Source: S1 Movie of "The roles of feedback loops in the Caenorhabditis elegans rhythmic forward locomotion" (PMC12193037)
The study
The authors combine calcium imaging of motoneurons and muscles with a computer model of the worm's body, muscles and nerve circuit, to study how the body movements used in locomotion are produced and adjusted. Recordings of real worms in oils of different viscosity supply measurements for setting and checking the model.

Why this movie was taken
It is the real-worm recording, for comparison with simulated worms. A wild-type (N2) adult at day 1 was placed in a 50 µl droplet of 50% Halo 700 (half Halocarbon oil 700, half Halocarbon oil 27) on an unseeded agar plate and filmed with a WormLab tracking system. Single greyscale view, no fluorescent marker, no labels. Methods state one worm per droplet, 14 frames per second and 15 s per recording, which fits the 210 frames here. No scale bar or printed clock. The paper does not explain the faint curved lines at the left and lower right.

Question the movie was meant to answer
How do the worm's body shape and position change over time in this oil mixture?

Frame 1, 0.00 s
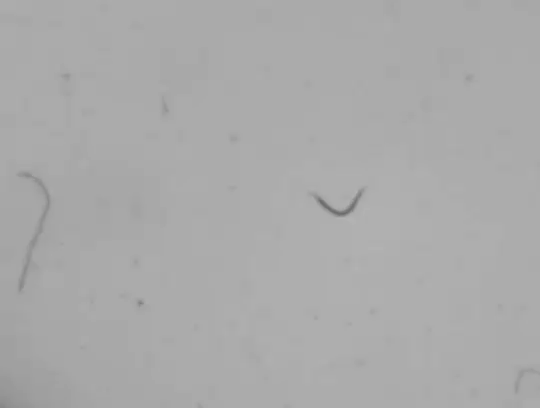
The system is one adult *C. elegans*, a pressurised tube whose elastic cuticle is bent by dorsal and ventral rows of body-wall muscle. From other work, cholinergic motoneurons excite muscle on one side while GABAergic motoneurons relax the opposite side. For forward movement, B-type motoneurons driven by AVB interneurons, together with stretch feedback from neighbouring segments, pass bends from head to tail; A-type motoneurons serve reversals. The worm normally lies on its side, so the bends we see should be dorsoventral. Because inertia is negligible at this scale, thrust comes from drag being greater across the body than along it. In other studies, heavier mechanical load makes undulation slower and shorter in wavelength, from swimming towards crawling. This oil mixture tests how the circuit and muscles set that gait under a viscous load.

Here the worm holds one broad bend centred near midbody, so muscle on the concave side is probably shortened and the opposite side stretched. The ends are fairly straight, with no clear counter-bend. That fits a long, swimming-like wave, though one posture cannot establish wavelength, frequency or direction. Both ends taper and fade, so I cannot yet tell head from tail, nor dorsal from ventral.

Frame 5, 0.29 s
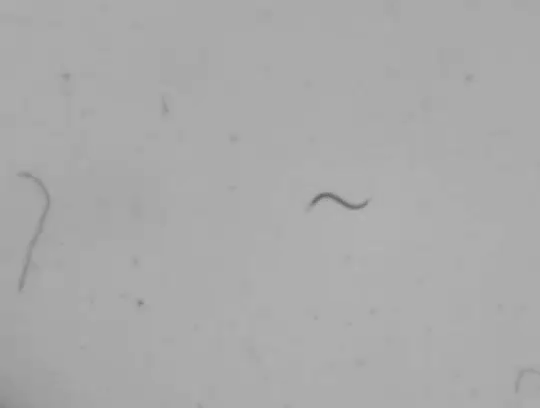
The worm is now sending bends along its body: a new bend of the opposite sign begins at the left-hand end within about 0.07 s and deepens behind the tip. Meanwhile the original midbody bend keeps most of its depth and shifts about 0.3 body lengths toward the other end. By 0.29 s two opposing bends form an S. Muscle on opposite sides is probably shortened in the two halves, with activity switching sides first at the leading end and its neighbours following after a delay.

If this is forward locomotion, the wave's origin marks the head, and B-type motoneurons with stretch feedback probably carry it tailward. A reversal driven by A-type motoneurons would swap the ends, so that choice stays open. The ends spread apart as the body straightens, but the worm makes no clear net progress yet.

My earlier reading of a long, swimming-like wave is weakened, because roughly one full wavelength now fits on the body, suggesting a more intermediate gait under this load.

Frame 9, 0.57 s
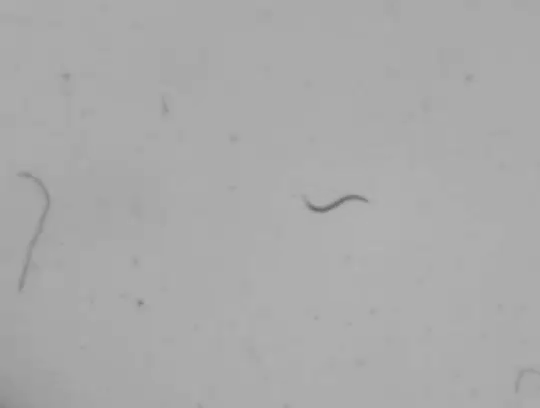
The worm has passed its bends from left to right until the body nearly mirrors its earlier S. The left-end bend travels roughly half a body length while the old right-hand bend runs off the other end. A bend of opposite sign then forms behind the left tip and deepens by 0.57 s. Muscle contraction has therefore probably switched sides along most of the body, with neighbouring segments following in sequence.

Each S is mirrored about 0.32 to 0.36 s later, which implies very roughly 1.4 to 1.5 Hz if both halves of the cycle are equal. That is near the 1.5 Hz reported for swimming in bulk fluid (PMC2430527) and well above the 0.5 Hz or so of crawling (PMC7986531), while the wavelength remains near one body length. The gait thus looks intermediate in wavelength but swimming-like in tempo.

The body shifts perhaps 5% of its length leftward, opposite to the wave, consistent with drag-based thrust. A reversing worm would also move opposite to its wave, so progress alone cannot separate forward movement from reversal; the left end is probably the head, but this is unconfirmed.

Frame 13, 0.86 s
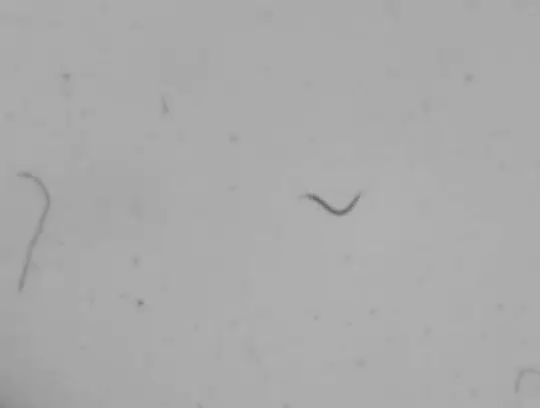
The worm passes another bend toward its right-hand end, and the bend keeps or slightly gains depth on the way, so muscle along one side of midbody is probably near peak shortening. This bend moves from about a quarter to three-fifths of the way along the body, while the opposing bend ahead of it runs off the right end by 0.79 s. The left tip then turns the opposite way by 0.86 s. This sequence fits motoneuron activity switching sides first at the left end, with neighbours following. Most of the bend's curvature is already present near its origin, so each segment seems to pass on nearly the full bend to the next, against the elastic cuticle and viscous oil.

The single midbody bend at about 0.75 to 0.79 s resembles the starting posture, with the same sign, so one full cycle takes nearly 0.8 s. About 1.3 Hz is therefore a better estimate than doubling the half cycle. Between these matched postures the body moves about 0.08 body lengths leftward, and much of the tips' other movement comes from the body folding and reopening.

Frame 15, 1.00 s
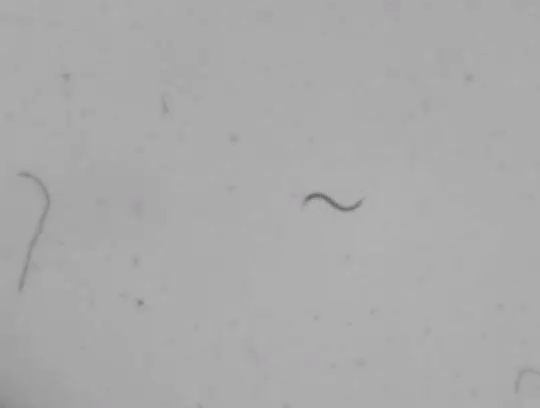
The worm completes another side-switch at its left-hand end. The tip that had just begun to turn at 0.86 s swings farther over, and a full opposing bend forms behind it by 1.00 s, centred about a quarter of the way along. The older bend slides to between 0.7 and 0.8 of body length and keeps most of its curvature. It looks flatter mainly because less of the body remains beyond it, so its muscle is probably still shortened there. This is what a travelling wave of contraction should do: segments nearer the trailing end take over the bend as those ahead of them let go.

The S resembles the posture at about 0.22 s, roughly 0.79 s earlier. This supports a rhythm of about 1.3 Hz with about one wave per body length. Between those two postures the body moves only about 0.06 body lengths leftward, so thrust per bend is small.

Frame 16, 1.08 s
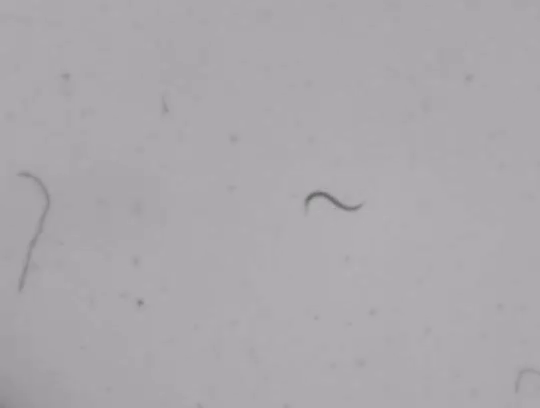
The worm is still building the bend at its left end while the older, opposite bend moves out toward the right. The left tip swings farther toward the concave side and now hooks sharply, so muscle there is probably still shortening and has not switched sides. If this end is the head, head motoneurons such as SMD and RMD may add to the drive; SMDD neurons are needed for head bending in other work (PMC6010301), but the frames cannot show which cells are active.

Both bends slide rightward together by very roughly a tenth of a body length in 0.08 s. That agrees with a wave about one body length long at about 1.3 Hz. The right tip drops while the bend before it stays about as sharp, so that bend is running out of body rather than clearly relaxing.

The left tip draws back slightly as the hook closes, so the worm folds here without clear leftward progress.

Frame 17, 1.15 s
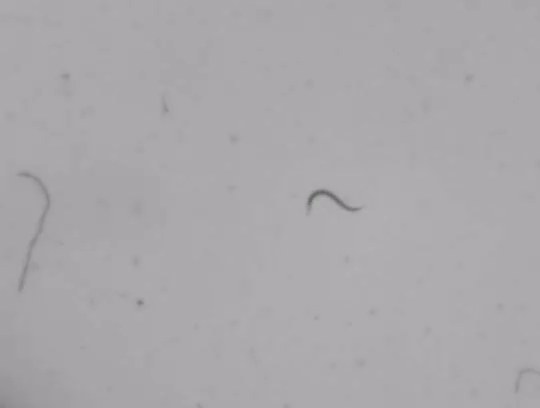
The worm carries its leading bend off the left tip and into the body behind it. The tight hook opens into a broader, rounder arch whose crest moves toward midbody, while the tip stops turning inward and ends in a short, fairly straight segment. Bending at the very tip has therefore probably peaked, with contraction recruiting neighbouring segments on the same side. The tip has not visibly turned the opposite way, so no side-switch can be claimed yet.

The opposing bend is pushed closer to the right tip, which sinks again as the bend shortens. That supports the idea that the bend is running out of body, although relaxation of its muscle could also contribute.

The arch also rises slightly and the ends draw a few percent of a body length closer, with the left tip moving back. This is what deepening a bend does to a body of nearly fixed length, so it need not mean backward travel. Leftward progress is still not visible in this step.

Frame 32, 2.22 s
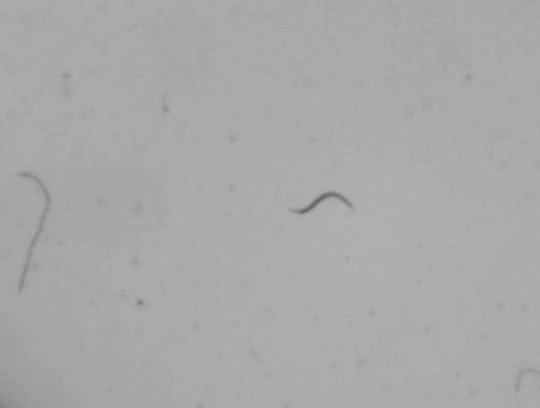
The worm sends about one and a quarter undulations along its body, and a rhythmic gait with slow net progress is now clear. The arch behind the left end reaches midbody by 1.29 s as the left tip turns the other way, and the opposing bend follows the same path. A new arch has formed by 1.87 s, and at 2.01 s the hooked posture of 1.15 s has nearly returned. One cycle therefore takes about 0.86 s, or roughly 1.2 Hz, slightly slower than the first cycle.

Between these matched postures, both ends lie nearly a tenth of a body length farther left, opposite to the wave. This is real displacement rather than folding. The body still slips heavily, probably because oil resists sideways motion only modestly more than lengthwise motion; on agar, worms slip much less (PMC2430527).

The regular left-end origin suggests the same motor circuit stayed engaged, probably B-type forward drive, with no change in wave direction visible.

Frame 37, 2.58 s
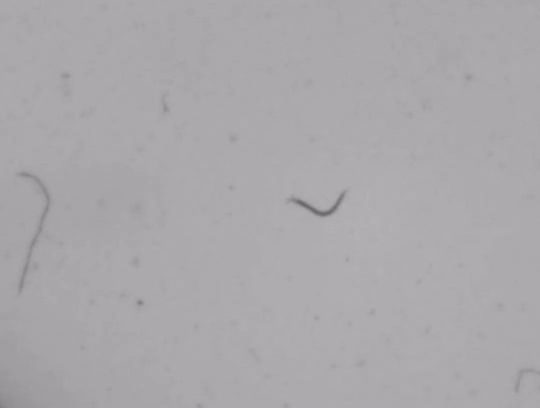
The worm passes another bend down its body, switching muscle sides along most of its length. The shallow bend behind the left tip at 2.22 s deepens and travels to just behind midbody by 2.58 s, while the opposing bend runs off the right end by about 2.51 s. Muscle on the travelling bend's concave side has probably been recruited segment by segment, and its curvature is greatest as it reaches midbody.

The leading part straightens by 2.51 s, and its tip starts to turn the opposite way at 2.58 s. This straight stretch probably marks where one side is relaxing before the other takes over, helped by cuticle recoil.

The bend covers roughly 0.4 body lengths in 0.36 s, which fits about 1.2 Hz and about one wave per body length. It loses little depth behind midbody, so trailing segments are recruited nearly as strongly. Net progress is not clear over this half-cycle.

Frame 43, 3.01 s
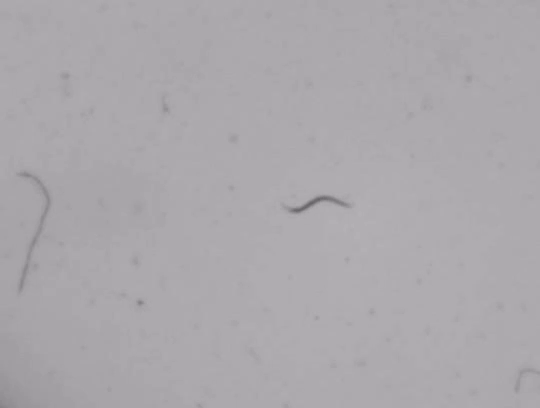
The worm switches muscle sides along most of its body again, but with shallower bends than in the hooked cycle at 1.15 s. A new bend forms behind the left tip by 2.66 s and travels to about 0.6 of body length by 3.01 s, while the deep opposing bend flattens and leaves at the right end. The left tip starts turning back by about 2.87 s, before any tight hook develops, and another opposing bend follows. The muscle there has probably been switched off earlier or driven less strongly; bending out of the focal plane could also hide some curvature. Because the same side bent deeply at 1.15 s, a fixed dorsal-ventral difference is a poor explanation.

Slightly more than half a cycle in 0.43 s keeps the rhythm near 1.2 to 1.3 Hz. The ends spread as the body straightens, without clear net progress. The bend crest slides backward over the plate by about a third of a body length, direct evidence of the heavy slip inferred earlier.

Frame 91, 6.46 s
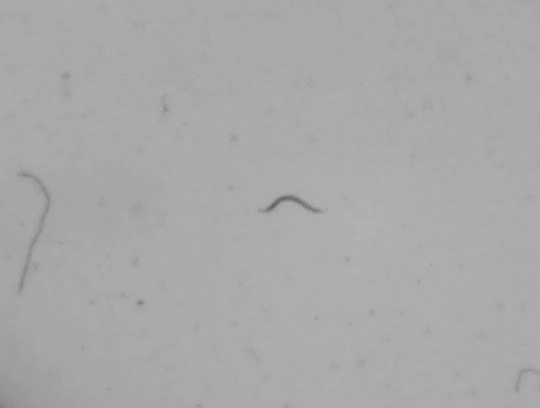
The worm keeps the same travelling-wave gait and turns it into slow, nearly straight progress. Its body now lies about a third of a body length farther left than at 3.01 s, with little sideways drift. That is about 0.1 body lengths per second, or 0.08 to 0.09 per undulation, so heavy slip persists.

In the latest cycle, bends again start at the left end and run off the right, and the S of 5.31 s nearly returns by 6.17 s. The rhythm therefore holds near 1.1 to 1.2 Hz with roughly one wave per body length. Stable tempo suggests steady rhythmic drive and no visible fatigue under this load. Sustained leftward travel favours B-type forward drive, since reversals on agar are usually brief. The leading tip is also consistently paler than the trailing one. As worm tails are usually darker than heads (PMC8903547), this supports the leading end being the head.

Bend depth varies more than timing. The midbody arch is deep at 4.67 s, only a little over half as sharp at 5.60 s, and partly recovered at 6.46 s after the left tip hooks. Muscle drive probably fluctuates between cycles on the same side, so the shallow bends at 3.01 s were not a lasting decline.

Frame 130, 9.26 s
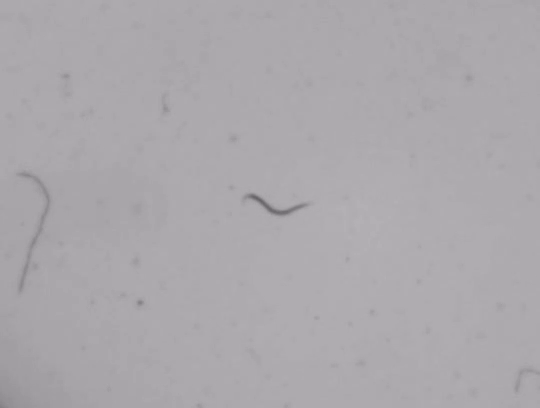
The worm keeps sending bends from leading to trailing end, but its rhythm slows in steps. Cycles lengthen to about 1.0 s between 6.5 and 8.1 s. The bend at about 0.6 of body length at 8.11 s then runs off the trailing end while its same-side successor forms behind the leading tip by 8.68 s, and at 9.26 s that bend has only reached about 0.55. This latest cycle takes about 1.15 to 1.2 s, near 0.85 Hz, so the stable tempo seen up to 6.46 s no longer holds. Slightly more than one wave fits on the body.

The two sides also become unequal. The arch that leads the 8.54 s posture fades as it passes midbody and is very shallow by 8.68 s, while the opposite bend behind it stays deep. Drive or stretch coupling along one side is probably weaker toward the tail.

Progress has slowed too: the body moves about 0.2 body lengths over 2.8 s, with only about 0.05 of that in the latest cycle. Fewer waves per second and a nearly straight rear probably both reduce thrust.

The leading tip still hooks strongly at 8.83 s, so muscle there can still contract well, which argues against simple muscle exhaustion. Weaker rhythmic drive, perhaps from AVB, or a change in mechanical load are plausible alternatives.

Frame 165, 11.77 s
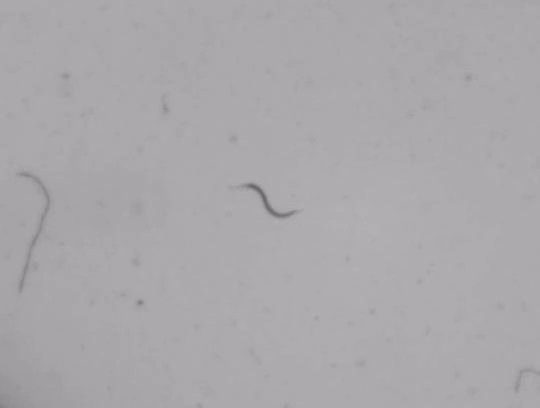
The worm keeps undulating slowly, so the slowing noted at 9.26 s was not one isolated long cycle. The slowest cycle, about 1.3 s, spans roughly 8.8 to 10.1 s. After it, the S posture of 10.62 s returns by 11.77 s, about 1.15 s later or 0.87 Hz, with bends still starting at the leading end. This persistence supports reduced rhythmic drive, although altered sensory feedback or changing mechanical load could also contribute.

Bend strength differs between the two sides, mostly behind the head region. The arch that is deep near the leading end at 9.55 s has largely faded by midbody, leaving the rear nearly straight at 9.83 s, and the next one again passes midbody shallow at 10.91 to 11.05 s. On the other side, the leading-end hook grows into a deep midbody bend by 11.34 s and travels on. Muscle can still shorten strongly there, so slow timing does not mean weak contraction. This imbalance leaves open the dorsal-ventral difference I called unlikely at 3.01 s.

The imbalance is now turning the worm: between the matched S postures its body axis rotates by about 12 to 14 degrees toward the concave side of the deeper bends. The body moves only about 0.12 body lengths over 2.5 s, and about 0.05 between the matched S postures. Fewer and shallower bends probably reduce thrust, while heavy slip continues.

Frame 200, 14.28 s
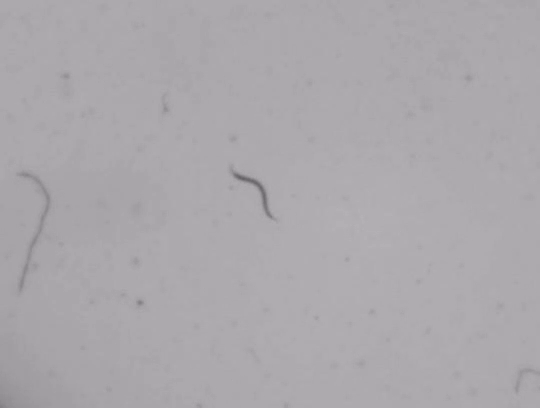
The worm keeps its forward-type wave and continues to turn, because bends on one side last longer and stay stronger toward the rear. The hook at the leading end grows into a deep midbody bend by 13.71 s. The opposite bend is just as deep at midbody at 13.13 s and somewhat shallower at 14.14 to 14.28 s, but it occupies midbody for only about 0.4 to 0.5 s, against about 0.6 s for the favoured side. Comparing the similar S postures at 11.77 and 14.00 s, the body axis has rotated by a further 15 to 20 degrees toward the favoured bend's concave side. A bias in drive between the two sides could produce this; because it is clear at midbody and behind, it need not come from head steering circuits alone. Uneven drag or flow in the droplet could also contribute.

The two cycles between those S postures take about 1.08 and 1.15 s, roughly 0.9 Hz, so the slower rhythm persists, and about one wave still fits on the body. Yet the worm advances about 0.2 body lengths between them, some 0.1 per undulation, as much per bend as in the early part of the movie. Bends are again deep on both sides and reach the rear, so bend depth along the whole body probably matters to thrust as well as tempo. Slip remains heavy, and no reversal of the wave is visible.

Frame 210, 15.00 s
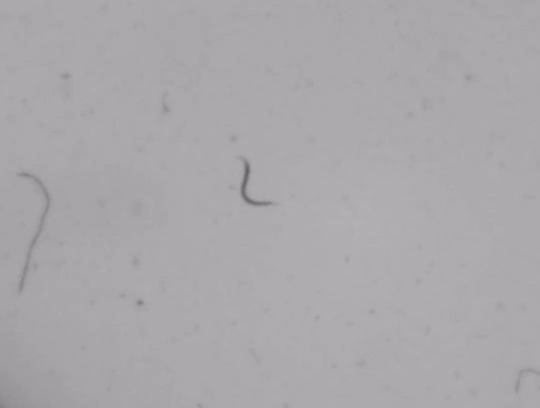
The worm starts another undulation at its leading end and carries it past midbody, so muscle has switched sides in sequence along most of the body. The small bend just behind the tip at 14.28 s deepens by 14.64 s and reaches nearly 0.6 of body length by 15.00 s. The opposing bend runs off the trailing end by 14.78 s, and the leading tip turns sharply the opposite way at the end.

This half-cycle takes about 0.7 s near the leading end, longer than the roughly 0.5 s of the opposite one before it, while the whole cycle still takes about 1.15 s. The rhythm has therefore not slowed further; the worm divides each cycle unequally between its two sides. The bend falls on the same side as the deep one at 13.71 s and is again strong. A dorsal-ventral bias in drive is therefore plausible, with a longer burst of excitation on that side.

The body folds tightly at 14.78 s and partly reopens, which makes net progress over this half-cycle hard to judge. The recording ends with the tailward-type wave intact and no reversal.

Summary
The worm swims by passing dorsoventral bends along its body. Muscle probably shortens on one side, then the other, in sequence, driven by B-type motoneurons and stretch feedback (known from other work; not visible here). Bends start at the leading (left) end and leave at the trailing end, as at 1.00 and 2.22 s, with about 1.2 body lengths per wave early and 1.05 to 1.1 later. No wave reversal is seen in about 15 undulations. The leading tip is also the paler one, as heads usually are (PMC8903547), so it is probably the head. The rhythm was about 1.15 to 1.2 Hz until about 6 s, fell to 1.0 Hz by 6.5 to 8 s and to nearly 0.75 Hz around 9 to 10 s, then settled near 0.9 Hz. The worm travels about 1.2 body lengths in 15 s, or 0.08 per undulation, so slip is heavy. It advances at about 0.1 body lengths per second early, 0.04 around 9 to 10.5 s, and 0.09 to 0.1 after 12 s. From about 9 s its body axis rotates, by roughly 50 degrees in all, toward the concave side of its stronger bends, and its path follows after about 11.5 s.

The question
The movie answers this clearly for posture and position, but for one worm only. Body shape alternates between a single midbody bend (0.00 s) and opposing S shapes (1.00 and 2.22 s), because a bend wave slightly longer than the body travels along it. Position changes slowly, opposite to the wave: frames 1.00 and 14.00 s show a similar S displaced by about one body length and rotated by about 45 degrees. Whether this gait is caused by the oil is not answered, since no other viscosity is shown. Nerve and muscle activity is also only inferred.

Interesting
1. The rhythm slows by about a quarter while wavelength shortens by only about a tenth, so the wave itself travels more slowly. Both changes go in the direction expected of a heavier load (PMC4277086), but falling pacing drive could also do this. I am fairly sure of the slowing, but not of its cause. Longer recordings with AVB or B-motoneuron calcium imaging, tracking of the worm's depth in the droplet, and other viscosities could separate fatigue, load and adaptation.

2. Bends become unequal between sides from about 8.5 s, as heading turns. The arch on one side fades behind midbody (8.68, 9.83, 11.05 s), and later its counterpart mainly lasts longer (13.71 and 15.00 s). The bias is clearest at midbody and behind, so head-driven steering is not a full explanation; unequal B-type drive, unequal stretch coupling or uneven drag are alternatives. I am moderately sure of the asymmetry. Imaging dorsal and ventral B motoneurons, silencing SMD or RMD, and tracking particles in the oil would test these.

3. Bends that are deep behind the head tend to be deep at midbody, but unequally on the two sides: the correlation is about 0.8 on the side that bends deeply at 11.34 s and about 0.55 on the other (14 bends each), where a strong bend at 9.55 s fades before midbody. The head may set the amplitude that later segments inherit, with coupling weaker on one side. I am unsure, with one worm. Optogenetically weakening head muscle, and measuring how far each side's bends then shrink, would test it.

